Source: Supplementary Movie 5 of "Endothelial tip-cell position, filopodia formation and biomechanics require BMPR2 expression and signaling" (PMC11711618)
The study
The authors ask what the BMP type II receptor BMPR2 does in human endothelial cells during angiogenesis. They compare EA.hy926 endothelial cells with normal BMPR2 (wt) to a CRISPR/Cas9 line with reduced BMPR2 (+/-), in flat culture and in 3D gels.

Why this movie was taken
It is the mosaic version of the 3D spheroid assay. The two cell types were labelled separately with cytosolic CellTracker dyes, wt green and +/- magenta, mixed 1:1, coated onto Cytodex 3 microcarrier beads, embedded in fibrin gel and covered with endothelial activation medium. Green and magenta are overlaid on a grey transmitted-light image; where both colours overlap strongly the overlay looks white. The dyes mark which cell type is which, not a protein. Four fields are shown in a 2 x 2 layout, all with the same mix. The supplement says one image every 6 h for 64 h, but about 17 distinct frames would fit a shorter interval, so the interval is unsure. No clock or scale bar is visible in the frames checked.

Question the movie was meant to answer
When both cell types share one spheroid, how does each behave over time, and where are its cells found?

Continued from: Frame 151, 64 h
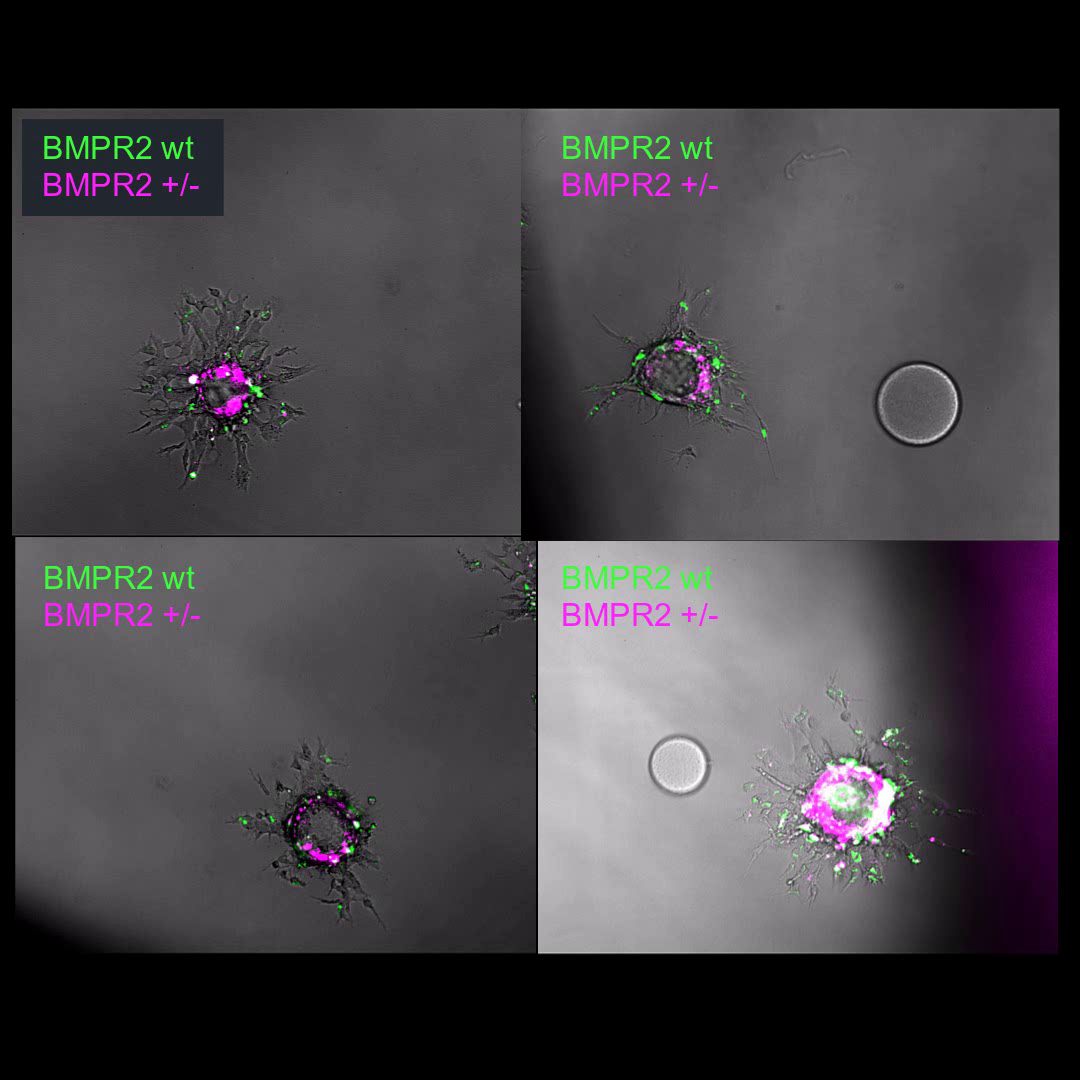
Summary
Endothelial cells coating a bead mimic a parent vessel wall. Activated by the medium, such cells are known to grip fibrin through integrins, loosen it with proteases and pull their bodies forward; the movie shows the movements but not these molecules. It holds eleven distinct images about 6 h apart, so each onset is known only to within one interval. In the first two, wt and +/- cells stay on their beads, spreading and rearranging in mixed patches. Short protrusions enter the fibrin in the third, shown from about 13 h, and are longer and more numerous by 18 h. By 31 h, dyed cell bodies, mostly wt, occupy the gel around several beads. A minority of +/- cells also leaves, and at 31 h one sits just behind the tip of a process from a neighbouring spheroid. By 51 h, wt cells lie in processes around all four beads, while readable +/- signal remains mainly on the surfaces. The outgrowth widens through 64 h into a broad crown, clearest around the upper-left bead, and by then many invaders have little readable dye. The bare beads grow no sprouts. Whether any sprout forms a lumen cannot be seen.

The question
The movie answers partly. Wt cells are found both on the beads and in the fibrin, where they are the commonest readable invaders from 18 h onward. Most readable +/- cells stay on the beads, and a few stand outside. At 51 h, about 64% of readable wt-only dye area around the upper-left bead lies off its surface, against 3% for +/-; around the +/- rich upper-right bead it is about 41% against none. The 64 h frame supports the pattern, but faded dye leaves many invaders unassigned. Overlapping signal hides genotype on the lower-right bead, where it waxes and wanes with wt-channel brightness, and the dyes may be unequally bright. The movie shows biased position, not its cause. In the companion movie, the +/- spheroid alone sprouts but covers less area than the wt one, so the bias need not come only from competition. In other work, BMPR2-deficient endothelial cells adhere, spread and contract more strongly through integrins (PMC6927666), a possible reason to stay on the bead that is untested here.

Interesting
First, wt dye fades to small spots in invaders around the two left-hand beads, while +/- dye stays bright on the beads. Invaders may divide more, or the two dyes may differ in loss; readable wt dye does not decline around the upper-right bead, so fading is not uniform. The cause is uncertain. Swapping dyes, using stable nuclear reporters and labelling S phase with EdU would separate these.

Second, the +/- rich upper-right bead sprouts sparsely, and its readable invaders are wt. Outgrowth may depend on how many wt cells are available to lead, although this bead also looks thinly coated. Confidence is low, from one bead. Varying the mixing ratio at fixed cell density, and restoring BMPR2 in +/- cells, would test it.

Third, invasion may combine connected strands with detachment. Dye-poor cells fill the gaps between dyed invaders late on, yet a wt cell leaves the upper-right bead by 44 h, travels without a visible link, and by 64 h has thin processes running back toward the bead; an undyed cell also sits alone nearby, its origin unclear. Membrane reporters, VE-cadherin staining and imaging every 10 to 15 minutes in 3D would show whether links form or break.

